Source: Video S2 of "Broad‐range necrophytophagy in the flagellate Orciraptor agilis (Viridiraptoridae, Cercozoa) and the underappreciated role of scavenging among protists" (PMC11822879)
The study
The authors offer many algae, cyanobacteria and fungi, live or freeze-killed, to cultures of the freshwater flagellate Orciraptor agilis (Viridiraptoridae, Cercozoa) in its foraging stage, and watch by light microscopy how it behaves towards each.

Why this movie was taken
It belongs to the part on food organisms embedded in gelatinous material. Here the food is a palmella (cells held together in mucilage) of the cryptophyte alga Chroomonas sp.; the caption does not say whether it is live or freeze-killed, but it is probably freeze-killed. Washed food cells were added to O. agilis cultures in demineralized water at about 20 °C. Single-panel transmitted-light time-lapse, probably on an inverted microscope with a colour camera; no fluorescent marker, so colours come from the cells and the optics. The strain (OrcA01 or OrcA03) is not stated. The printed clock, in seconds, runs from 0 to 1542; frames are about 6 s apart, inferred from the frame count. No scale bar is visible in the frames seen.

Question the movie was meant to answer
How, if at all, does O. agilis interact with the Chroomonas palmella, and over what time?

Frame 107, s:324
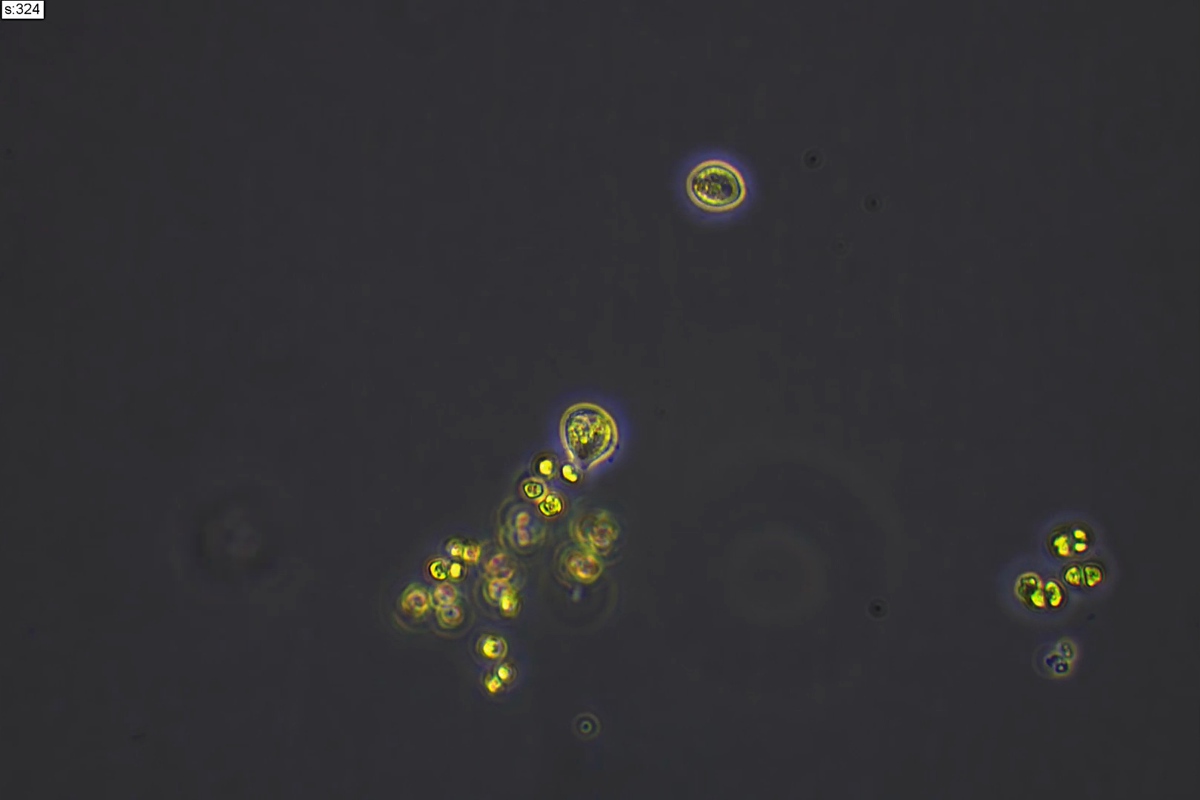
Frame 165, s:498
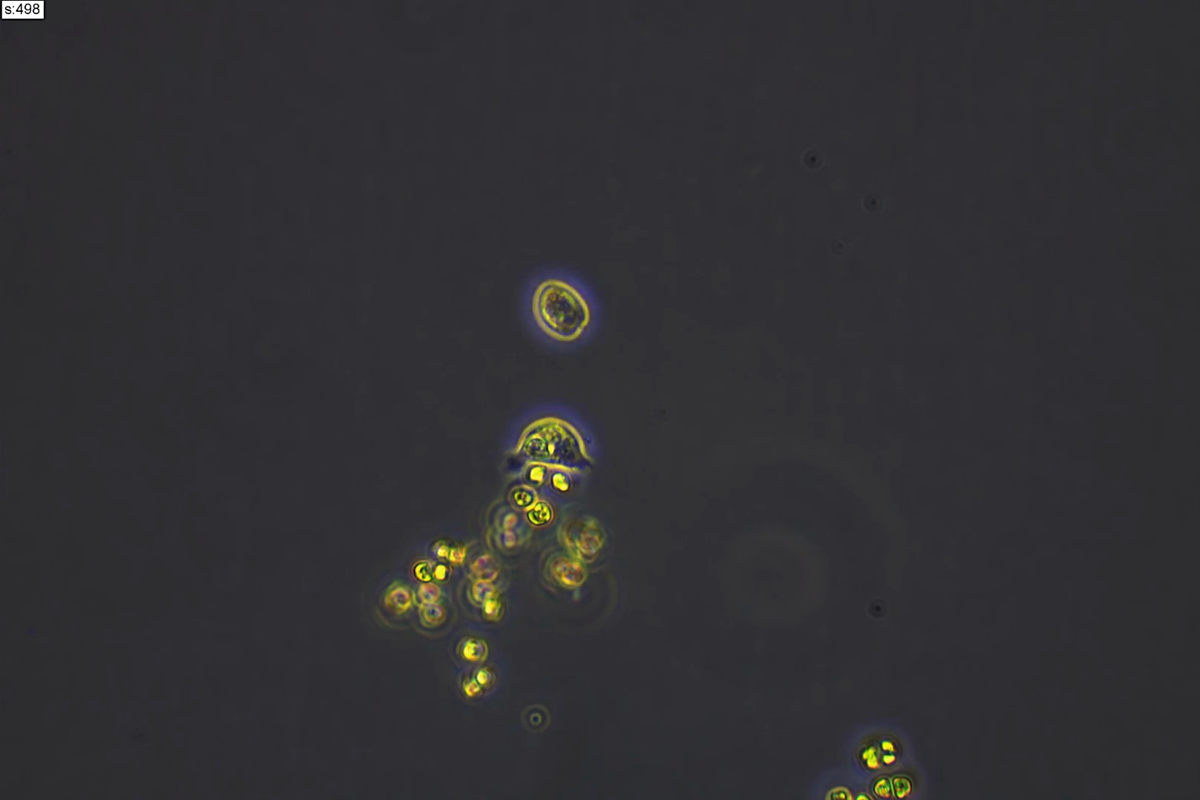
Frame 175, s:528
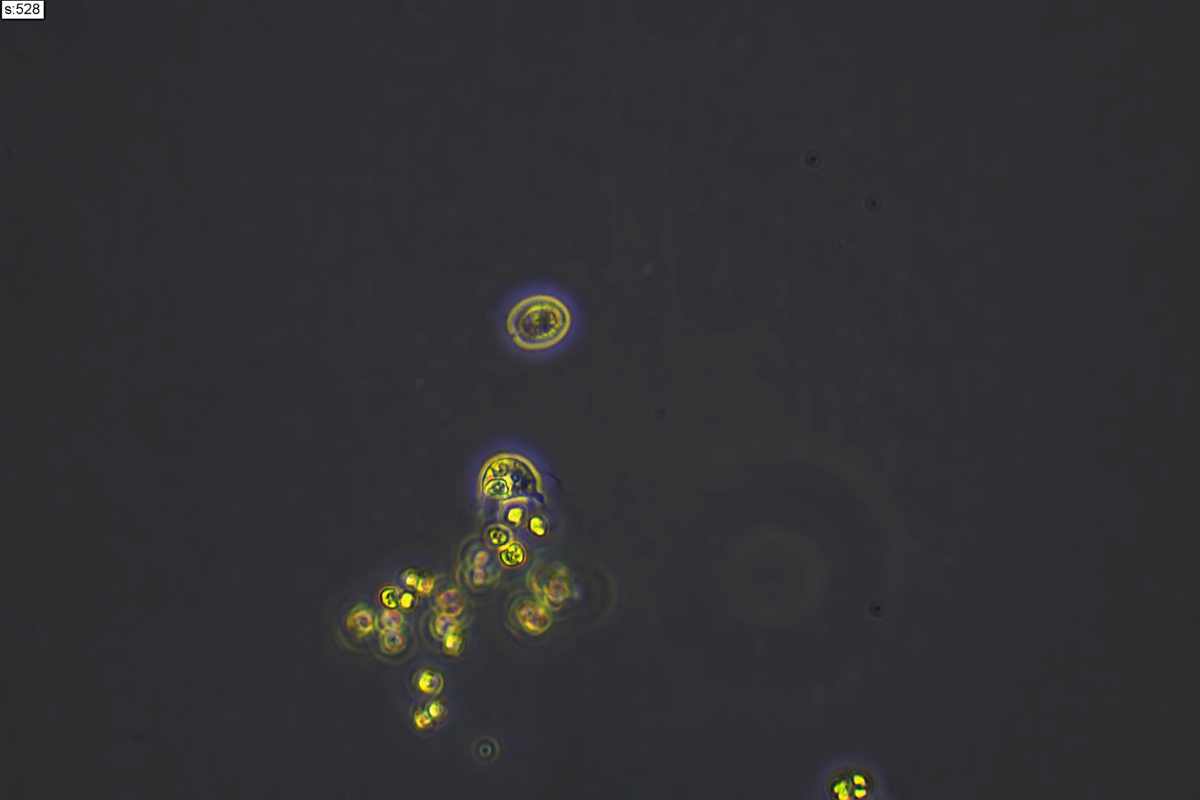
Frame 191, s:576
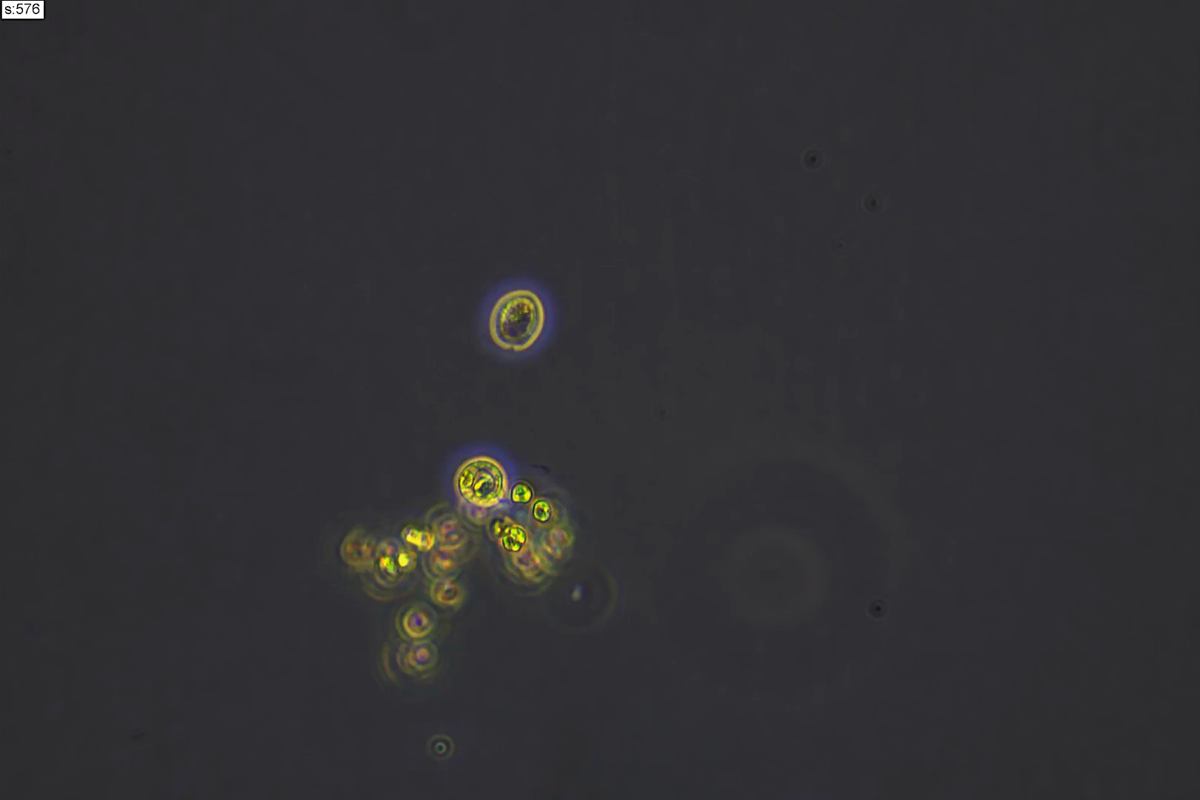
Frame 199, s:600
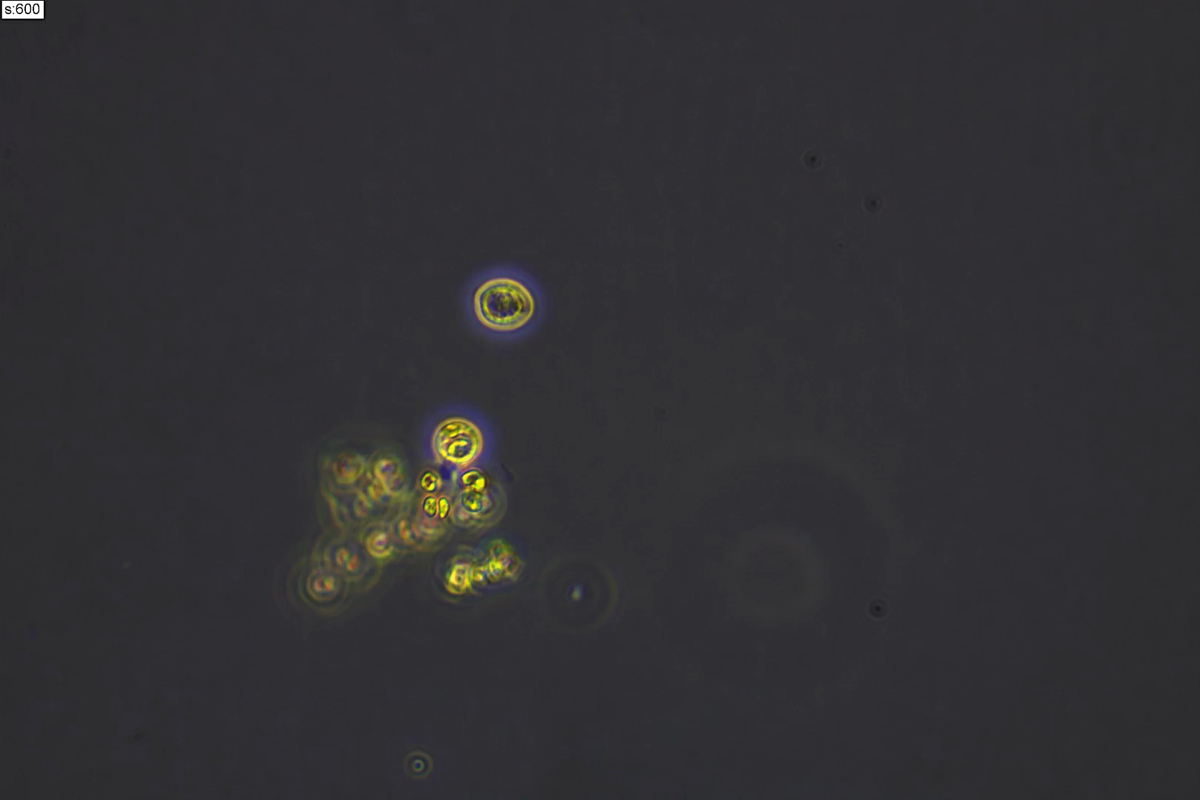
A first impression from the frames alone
Broad flat feeding front with thin ragged margins pressed on an otherwise invisible surface. Seen: the round cell becomes a dome whose straight base spans two algae without touching them, with dark, thin, ragged flanges extending beyond the body on both sides (clearest at frames 165-166); it shifts sideways, then collapses to a neck. Established: on walled algae this species applies an actin-rich lysopodium. Inference: the flat base probably marks the surface of the mucilage, and the cell may apply a lysopodium-like structure to gel as if it were a wall. If so, the front is triggered by the outer polysaccharide rather than by the prey cell itself.

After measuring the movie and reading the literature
Scavenging cell flattens against the algal slime
In one movie, one scavenging flagellate flattened for over a minute into a ragged-edged dome at what is probably the slime coat around dead algae, then moved sideways without taking either of the two nearest algae and without leaving a visible gap in the part of the coat that could be checked.

Orciraptor agilis eats dead algae. On walled algae it applies an actin-rich contact zone, the lysopodium, and cuts a ring (PMC9721047). The first reader saw a cell flatten towards a Chroomonas palmella and proposed that it treats the gel as a wall. Nothing here labels actin, enzyme or mucilage, and gel is never offered without prey, so that mechanism and trigger are untested. Everything below is one cell, one palmella, one clear dome.

The dome is real. The base becomes nearly straight, the cell widens modestly from about 60-65 to about 70 px (rough segmentation with some failed frames), and dark thin flanges peak near frame 166 and are gone by 172. It is clear for about 75 s. The base is apart from the algae only at about frames 160-172; at 148-157 no gap is resolved.

The 'invisible surface' is probably faintly visible. After the cell moves off, an arc lies over the same pair at 19.5-21 px, in 8 of 8 bins measured. A clump with no attached flagellate has a similar envelope, unlike a free flagellate's phase halo, and the source figure shows a gel outline. Against the simple reading, the base did not mark this boundary during the dome: it lay 5-10 px inside it, and came near only as the cell left. Pressing into soft gel is my inference; the sheath could not be seen beforehand, and an out-of-plane cell is possible.

No perforation is visible, but this is weak evidence: about 3 of the 11 bins under the base, including the side where the neck later entered, could not be checked, and no known hole was available as a positive control. Both nearest algae remain. A second inclusion appears inside the cell at about 171-173; no in-focus neighbour is missing, so reorientation is likelier than a meal. The cell moves at least 36 px sideways and then forms a neck. Later flat edges and ragged fans recur in the same cell, one with prey at its mouth, which keeps a phagocytic cup open. Video S1, on Eudorina, has no broad dome.

A brief spreading pseudopod fits best, about 50%. The paper reports a lysopodium on Eudorina gel, but for Chroomonas only 'pseudopodial action'; Figure 4E shows a narrow neck, Figure 1 only that dead Chroomonas is eaten. What is left as new is an undescribed detail of a reported behaviour. Decisive tests: mucilage negative stain and phalloidin in the dome state, and cell-free gel beads.

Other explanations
1. Lysopodium-like lytic front on gel (first reader's idea), about 22%. FOR: the authors report a lysopodium and mucilage lysis on Eudorina; the shape is compatible. AGAINST: about 75-100 s, against about 30 min on Eudorina; the arc is unbroken in 8 of 8 testable bins. But the base spanned about 11 such bins (u -25 to +30), so 3 at the ends, including the side where the neck then entered, are untested, and I have no positive control showing that a hole would be visible. The lack of a hole is therefore weak evidence.
2. Failed or early phagocytic cup, about 18%. FOR: base at the algal rims at 148-157; the later ragged fans (376-440) come with a prey cell at the mouth. AGAINST: from 160 the base is flat and apart from the algae.
3. Projection or phase-optics effect explaining the apparent contact, about 10%. FOR: single focal plane. AGAINST: outline and flanges change while the two algae keep similar focus.
4. Triggered by polysaccharide rather than prey: not testable here; gel and prey are always together.

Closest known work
PMC11822879 (source, opened) is nearest: same species and movie; it already reports a lysopodium on Eudorina gel and pseudopodial removal of Chroomonas cells. Left as new: only the description of a transient broad front with thin ragged margins at Chroomonas mucilage, in one cell.
PMC9721047 (opened at passages): cup-shaped F-actin-rich lysopodium and ring-shaped endocellulase on algal walls; perforation 45 min to at least 4 h. Same: specialised contact zone. Differs: firm wall, far slower, leaves a ring-like perforation.
PMC11358034 (opened at passages): vampyrellid with a pseudopodial 'foot' on the substrate under a spherical body. Same in general form; another lineage and substrate.
Busch & Hess 2017 (lysopodium) is cited in these papers but was not found and not read. Searches found no flat front on cryptophyte mucilage; they cover open titles and abstracts only.

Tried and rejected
Brightest-ridge line fit of the base: unstable, rms 4-7 px, replaced by recentred peak finding. Sheath over the left alga before the dome (frames 20-118): masked by defocus rings and the cell's halo, so no before/after comparison. Sheath arcs elsewhere in the main palmella: mostly out of focus; the other clump was used. Sheath continuity beyond u +/-20 after the dome: no peak measurable (cell halo on the left, the arc bends down on the right), so not testable. My earlier wording that the broad front left the gel unperforated was too wide and is narrowed. Cell width by threshold is rough.

